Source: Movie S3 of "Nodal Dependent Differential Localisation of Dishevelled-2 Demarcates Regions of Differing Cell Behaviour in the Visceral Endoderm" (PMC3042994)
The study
The authors examine how cells of the visceral endoderm (VE), the single-layered epithelium covering the early mouse embryo, behave while cells of the anterior visceral endoderm (AVE) migrate within it. The VE is one continuous sheet over both the epiblast and the extra-embryonic ectoderm.

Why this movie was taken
Only AVE cells had been followed live before, so the surrounding VE cells were filmed too. A cultured Hex-GFP transgenic mouse embryo (about 5.5 dpc; exact stage not stated for this movie) is viewed with anterior towards the viewer. Green is Hex-GFP, marking AVE cells; grey is DIC (transmitted light), showing apical cell borders. Coloured outlines, traced by hand, mark selected cells, to help follow them; the colours are not stains, and some are used for more than one cell. Single panel, confocal microscope, 40x lens, five focal planes captured per time-point, one time-point every 15 min. The opening frame is a text card, not an image. The printed clock (h:min) reads 3:45 in the last frame. Scale bar 50 µm.

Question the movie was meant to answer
What do the outlined VE cells do over time, in position, shape and contacts with each other, and does this depend on where they lie in the VE?

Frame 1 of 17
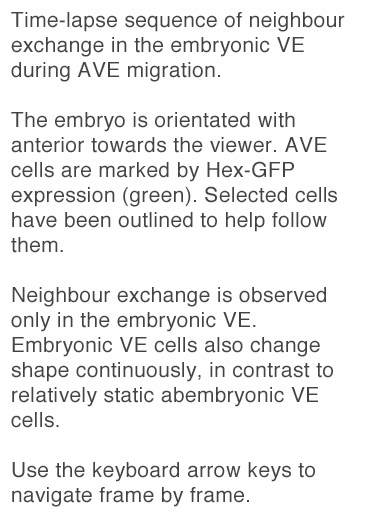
The visceral endoderm (VE) is a single-layered, polarised epithelium that wraps the whole egg cylinder at about 5.5 dpc, with its apical faces outward. It is continuous, but its distal part covers the epiblast and its proximal part covers the extra-embryonic ectoderm (the "abembryonic" VE of the title card). From other work, AVE cells arise at the distal tip and move proximally up one side, typically over a few hours, stopping near the epiblast/extra-embryonic boundary. There they secrete Nodal and Wnt antagonists such as Cer1, Lefty1 and Dkk1, which restrict primitive streak formation to the opposite side and so set the anterior-posterior axis.

The mechanical puzzle is how cells travel through an intact sheet without breaking its junctions. Surrounding cells could be pushed along, deform, or swap neighbours by shrinking some junctions and growing others, as in other remodelling epithelia. Following outlined cells in both regions tests whether such remodelling is regional, which might explain why AVE cells stop where they do.

No tissue is visible yet, so the embryo's starting state cannot be judged. The card states the authors' conclusion, that exchange and continuous shape change are confined to the embryonic VE; the coming frames must show it.

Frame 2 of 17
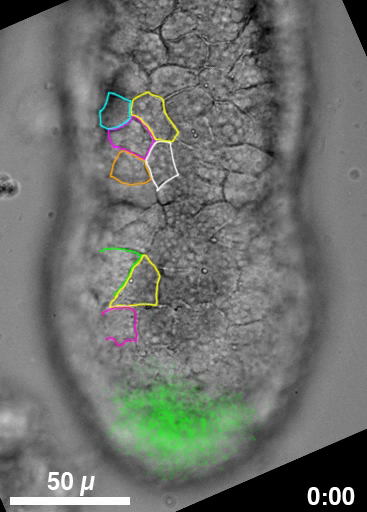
At time zero the AVE is still at or near its site of origin: Hex-GFP is confined to the distal tip, with its proximal edge roughly 70 µm short of the embryo's waist, which probably marks the epiblast/extra-embryonic boundary. Migration up this face therefore has most of its path ahead, through epithelium already filled with other VE cells.

The two regions look different from the start. Proximal VE cells have crisp, bulging borders, while embryonic VE borders are fainter, consistent with the flatter cells known to cover the epiblast.

Five outlined proximal cells form a contiguous patch. Nearer the AVE, a wedge-shaped embryonic VE cell shares a long oblique border with its lateral neighbour and abuts a third cell distally. These are the contacts to watch: exchange would require shared borders to shrink or new ones to form. The lateral outlines are open where the embryo curves away, so those contacts are only partly known. One time point shows no movement yet.

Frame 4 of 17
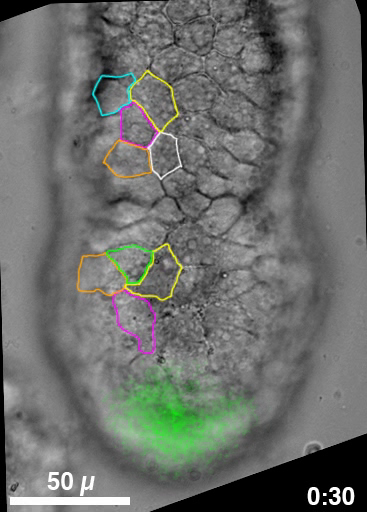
The embryonic VE is already deforming ahead of the AVE, and one contact looks like the start of a neighbour exchange. The wedge-shaped cell draws in its pointed lateral end and becomes a broader polygon. Meanwhile a second lateral cell, now outlined, loses most of its border with it, from roughly 9 to 3 µm between 0:15 and 0:30. That brings the original lateral neighbour close to the distal cell, although they do not yet clearly touch. In other epithelia, actomyosin tension shortens junctions this way, but forces are not visible here. The distal cell also lengthens, sending a narrow end toward the AVE.

The long oblique border I described earlier may have included the second cell's contact, which was not outlined at time zero.

The proximal patch changes less: its cells stay together, though one short contact narrows to about a point. Slight tilting could contribute to either shortening. Hex-GFP has advanced little, if at all, relative to the tissue.

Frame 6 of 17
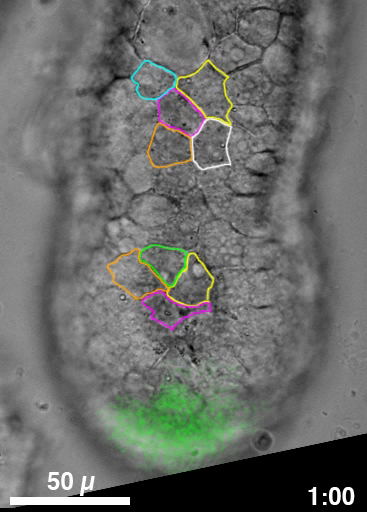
The embryonic VE keeps deforming although the AVE has made no clear advance. The distal cell changes most: between 0:30 and 1:00 it goes from stretched along the proximodistal axis to spread sideways, roughly halving its length and extending its border beneath the formerly wedge-shaped cell. The embryo has also rolled, which can widen cells by turning them face-on but would not readily shorten this one. Direct pushing by the AVE seems unlikely, because the gap to visible Hex-GFP widens; tension or rearrangement in unlabelled cells between them is possible.

The possible neighbour exchange has stalled near a four-cell meeting point: the second lateral cell and the wedge-shaped cell barely touch, and the original lateral neighbour has not clearly gained the distal cell.

Proximally, the contact that had shrunk to a point reopens to about 10 µm, so that shortening was reversible and not an exchange. These cells also change shape and contact lengths, but the five remain a coherent patch.

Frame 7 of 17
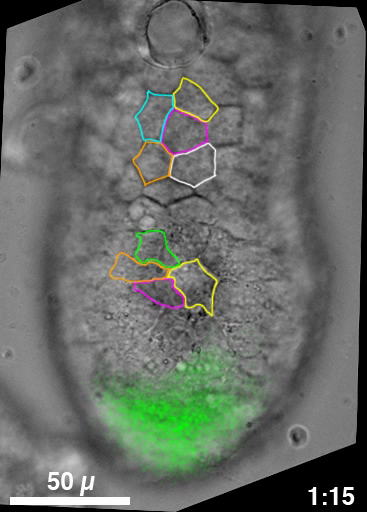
The neighbour exchange proposed earlier in the embryonic VE has not gone through; its junctions have partly reversed. The second lateral cell flattens along the proximodistal axis and stays wedged between the original lateral neighbour and the distal cell, regaining about 3 µm of border with the formerly wedge-shaped cell. A different contact is now shrinking: the original neighbour's border with that formerly wedge-shaped cell falls from roughly 17 to 4 µm. The distal cell withdraws from beneath it to lie mostly at its side. Such back-and-forth probably reflects fluctuating junctional tension.

Hex-GFP now reaches further proximally on one side, narrowing its gap to the formerly wedge-shaped cell, perhaps the first AVE advance, though the embryo has tilted again.

Proximally, the patch holds together, but its traced contacts differ: two cells that shared about 11 µm are now apart, and two others touch. Tilt and faint borders make this uncertain; if it persists, proximal cells exchange neighbours too.

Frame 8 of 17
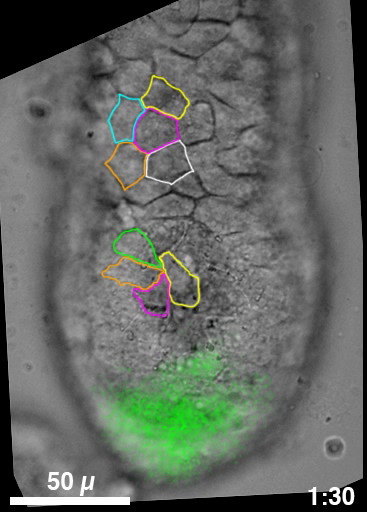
The embryonic VE cells keep remodelling, and the four outlined contacts now gather near a common point. The formerly wedge-shaped cell narrows into an oblique, elongated shape; because it still lies near the embryo's midline, rolling alone is unlikely to explain this. Its borders with both lateral cells are down to 2-3 µm each. The distal cell lengthens along the proximodistal axis, extending a tip into this junction while keeping a border of about 11 µm with the narrowed cell. In the mouse VE, rosettes of five or more cells meeting at a point become commoner during AVE migration and form by intercalation (PMC3274502); only four traced cells meet here, so this is a four-way vertex, the usual intermediate of neighbour exchange, unless an untraced cell also reaches it. It could resolve into new contacts or revert; neither has happened yet.

Hex-GFP shows a more distinct proximal patch but no clear advance, so the remodelling remains ahead of visible AVE cells.

The proximal cells change shape only modestly and keep the contacts traced at 1:15. With their borders now sharper, that arrangement looks real, but whether it arose by exchange or earlier borders were mistraced remains unresolved.

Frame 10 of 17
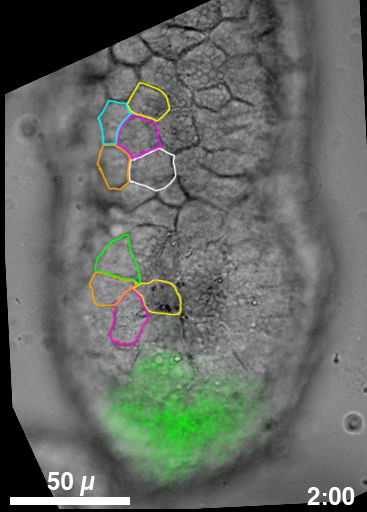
The embryonic VE cells keep changing shape around an unresolved junction. The four outlined cells still meet close to one point, as they did at 1:30, with no clear gain or loss of a neighbour. The formerly wedge-shaped cell shortens along the proximodistal axis, from roughly 23 to 14 µm, and broadens sideways. Because the embryo has rolled it away from the midline, foreshortening should have narrowed it, so this is probably real deformation.

The distal cell first thins to a sliver at 1:45, then swells and lengthens toward the AVE by 2:00, almost reaching the Hex-GFP-positive patch. Its apical area thus probably expands after constricting, although faint borders make the tracing uncertain. Hex-GFP itself gains a few micrometres at most, so the gap closes mainly through this cell's extension.

The proximal patch keeps every traced contact, and its lateral cells' slight narrowing fits the roll. Three-quarters of an hour of stable contacts here supports a quieter abembryonic VE, but the embryonic cells have not completed an exchange either.

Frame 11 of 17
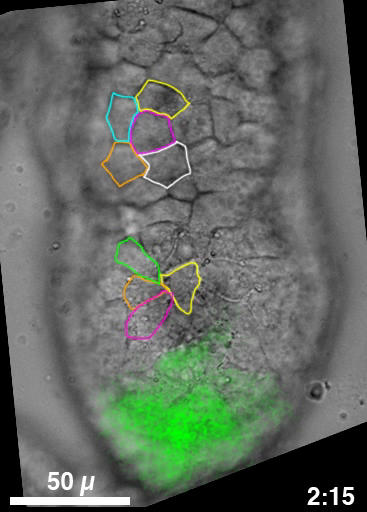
The embryonic VE cells redistribute their borders around the junction they share, without losing or gaining a traced neighbour. The distal cell's border with the formerly wedge-shaped cell halves, from roughly 12 to 6 µm, and the two lateral cells separate along part of their length, their border falling from about 19 to 11 µm. Over the same 15 minutes the second lateral cell extends its medial end: its border with the distal cell grows from about 13 to 17 µm and its short contact with the formerly wedge-shaped cell widens by a few micrometres. Rolling cannot easily lengthen some borders while shortening others between the same cells, so these are probably real junctional changes. The sheet shows no obvious tear; untraced cells or faint, misplaced borders could occupy the space between the lateral cells.

The formerly wedge-shaped cell lengthens again toward the AVE, from about 15 to 22 µm, reversing its earlier shortening.

Hex-GFP now extends a narrow front some 8 µm nearer the waist, the clearest sign of AVE advance so far. This front lies medial to the distal cell, whose gap to the AVE reopens.

Proximal cells keep every traced contact; their modest widening partly fits the roll.

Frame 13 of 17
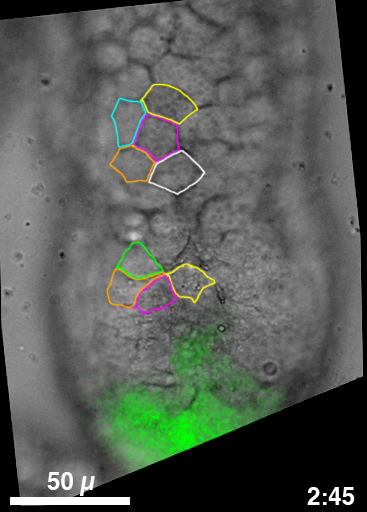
The embryonic VE cells briefly swap partners, then undo it. At 2:30 the second lateral cell has withdrawn from the formerly wedge-shaped cell and lies about 9 µm from it, while the original lateral neighbour reaches over to share about 6 µm of border with the distal cell. Losing one contact and gaining the one across it is a neighbour exchange in form, yet by 2:45 all four cells are back near a single point. Junctions this labile suggest fluctuating tension, although forces remain unseen and faint borders could misplace thin tips.

The distal cell has meanwhile shortened toward the waist, from about 20 to 15 µm, and extended its border with the formerly wedge-shaped cell from about 6 to 10 µm; that cell rounds up and then broadens sideways. The lateral cells regain part of their shared border, from about 11 to 16 µm. In front of them, a sharp untraced border running down from the waist now ends near this vertex, so untraced VE cells reach it too.

Hex-GFP's narrow tip is gone by 2:45, but the broader front has gained several micrometres, linked to the distal domain by a column. Defocus could blur the exact edge.

Proximal cells keep every traced contact, though border lengths vary by a few micrometres. They are therefore not rigid, just stable in their neighbours.

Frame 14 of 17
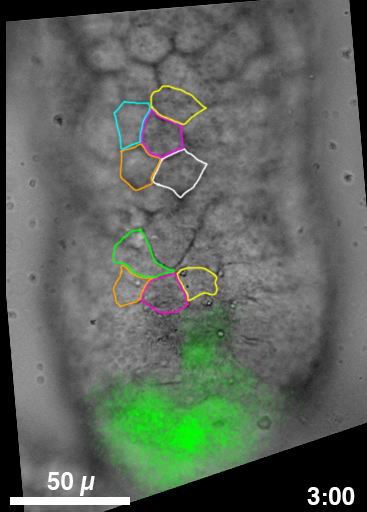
The embryonic VE resolves its four-cell vertex again in the direction of a neighbour exchange. The second lateral cell retracts its medial tip, its border with the distal cell falling from roughly 14 to 9 µm. The original lateral neighbour extends a taper into that place, gaining about 9 µm of border with the distal cell, so the second lateral cell no longer reaches the formerly wedge-shaped cell and lies about 12 µm from it. Loss of one contact and growth of another across it lets cells move within an intact epithelium, probably through junctional actomyosin. The same pair touched at 2:30 and had parted to a point by 2:45, so the vertex is flipping between two arrangements and this contact, seen at one time point, cannot yet be called a completed exchange.

Faint Hex-GFP now reaches some 7 µm further, nearly touching the formerly wedge-shaped cell, while its brighter patch hardly advances. A leading projection is possible, as AVE cells are known to send projections in the direction they migrate (PMC4216468), but softer focus would also spread a faint edge.

The proximal patch keeps every traced contact, in contrast with this flipping vertex.

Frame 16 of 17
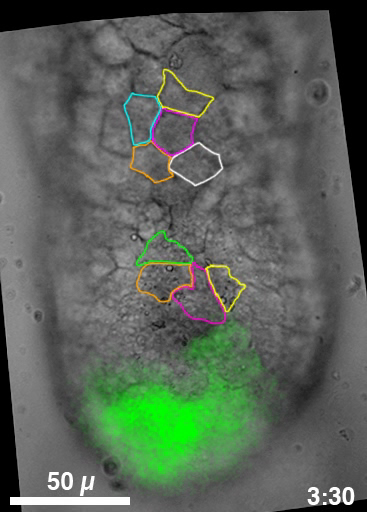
The embryonic VE vertex has flipped out of the arrangement seen at 3:00. At 3:15 the original lateral neighbour's contact with the distal cell is back to a point, and the second lateral cell again reaches the junction. By 3:30 the distal cell pushes a tapered end between the second lateral cell and the formerly wedge-shaped cell, its border with the latter growing from roughly 12 to 21 µm and with the second lateral cell from about 9 to 19 µm. The original lateral neighbour, which once bordered the wedge-shaped cell extensively, now lies about 7 µm from it, the widest separation so far. Local intercalation of the distal cell would produce this, probably by junctional remodelling, but contacts here have reversed within 15 to 30 minutes before, so the taper shows a possible step and not yet a settled exchange.

Hex-GFP now forms a broader front abutting the distal cell. The faint edge seen at 3:00 has drawn back by roughly 6 µm while the brighter front gains about 3 µm, as expected if a leading projection retracted or had been blurred by focus. VE cells also extend toward the AVE, so contact need not mean the AVE is pushing.

The proximal patch keeps every traced contact. Its uppermost cell becomes concave beside a large untraced cell, which may be indenting it: shape changes here too, without exchange.

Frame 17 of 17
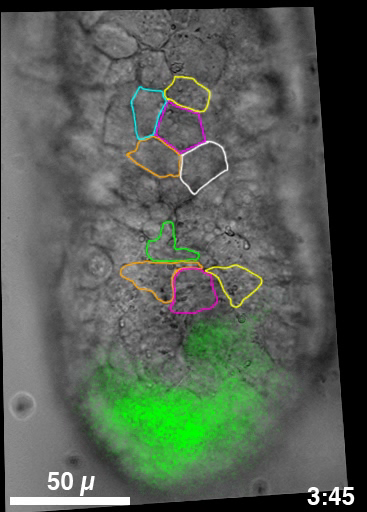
The embryonic VE undoes much of the arrangement seen at 3:30: the distal cell withdraws its taper and becomes compact, and its border with the formerly wedge-shaped cell falls from roughly 21 to 4 µm. The second lateral cell now sends a thin arm across the distal cell's proximal side, between it and the original lateral neighbour, nearly reaching the formerly wedge-shaped cell and bringing its own border with the distal cell to about 23 µm. Very thin traced arms could partly reflect faint borders. What persists is the original neighbour's separation from the formerly wedge-shaped cell: about 16 µm of border at 1:00 has become a gap of 6-7 µm, filled by untraced VE, while the second lateral cell's border with the distal cell has more than doubled from 9 µm. That is a net rearrangement, reached through labile intermediate contacts.

The proximal patch keeps every traced contact. Its uppermost cell loses its concavity and rounds up, so the indentation was reversible.

Hex-GFP stays close below the distal cell without clear advance, still about 50 µm short of the patch. Overall, both regions change shape, but repeated contact turnover is concentrated in the embryonic VE. From other work, VE over the extra-embryonic ectoderm permits little neighbour exchange, which may be why AVE cells stop there (PMC4216468). Probably embryonic junctions remodel more readily, letting AVE cells pass through an intact sheet; this movie shows neither the forces nor where migration stops.

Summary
The VE carries migrating AVE cells within an intact epithelium, so they can advance only if surrounding cells shift, deform or trade contacts. Up to 1:00 Hex-GFP stays near the distal tip, yet embryonic VE cells ahead of it already deform. At 1:15 the original lateral neighbour loses most of its border with the formerly wedge-shaped cell, and until 2:15 four traced embryonic cells share a common vertex, shrinking and regrowing contacts around it. The vertex then flips: the original neighbour touches the distal cell at 2:30 and 3:00, but the four meet at a point at 2:45 and 3:15, and by 3:45 the second lateral cell lies between the two. Some change is lasting: the original neighbour ends separated from the formerly wedge-shaped cell, and the second lateral cell's border with the distal cell has grown from 9 to 23 µm. The Hex-GFP front comes about 20 µm nearer the proximal patch over the movie. Roughly half of that is one step at 1:15, when the embryo tilts and the visible signal doubles; most of the rest comes between 2:00 and 3:00. The bright core hardly leaves the tip before 3:30. Proximal cells flex but keep every traced contact from 1:15. Junctional actomyosin probably drives the embryonic remodelling; no forces were measured.

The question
This movie answers the question partly. Embryonic VE cells change shape throughout and rearrange: the original lateral neighbour and the formerly wedge-shaped cell share about 16 µm of border at 1:00 (frame 6), about 6 µm at 1:15 (frame 7), little more than a point from 1:30 to 2:15 (frames 8 to 11), and lie 6-7 µm apart at 3:30 and 3:45 (frames 16 and 17). Individual new contacts are less secure, because most reverse within 15 to 30 minutes. Proximal cells remain a patch with constant contacts from 1:15 (frames 7 to 17), though they are not rigid. Behaviour therefore does depend on region, as in a second embryo of the study (Movie S5), where outlined embryonic cells gain a neighbour and keep it for the last 30 minutes while three proximal cells keep theirs. The claim that exchange occurs only in embryonic VE is less secure here, because two proximal contacts differ between 1:00 and 1:15 and stay changed, few cells are traced, embryonic borders are faint, and this is one rolling embryo.

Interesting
1. The uppermost proximal cell's traced area falls from roughly 345 to 200 µm² in one interval, 1:00 to 1:15, and an untraced cell then lies beside it where it had met its former distal neighbour. Division could explain the lost contact without active exchange, but the cell shows no mitotic rounding at 1:00; mistracing or tilt is equally possible. Confidence is low. Membrane and nuclear reporters would decide.

2. The embryonic cells are not clearly pushed ahead of the AVE. Their average separation from the centre of the proximal patch drops from about 63 to 53 µm in the tilting step at 1:15, then stays at 53-58 µm while the Hex-GFP front comes about 10 µm closer. The AVE thus seems to close on these cells while they rearrange in place. Confidence is low to moderate, since only four cells are traced on a curved surface. Three-dimensional tracking, with local laser ablation between AVE and neighbours, would separate pushing from independent movement.

3. Hex-GFP advances as a narrow column by 2:45, reaches furthest as a faint edge at 3:00, then draws back about 6 µm as a broader front forms to one side. A few leading cells, or projections like those known from AVE cells (PMC4216468), might probe a path that others follow. Confidence is low, because signal strength and focus also vary. Mosaic membrane labelling could identify leaders and projections, and ablating them would test whether followers need them.

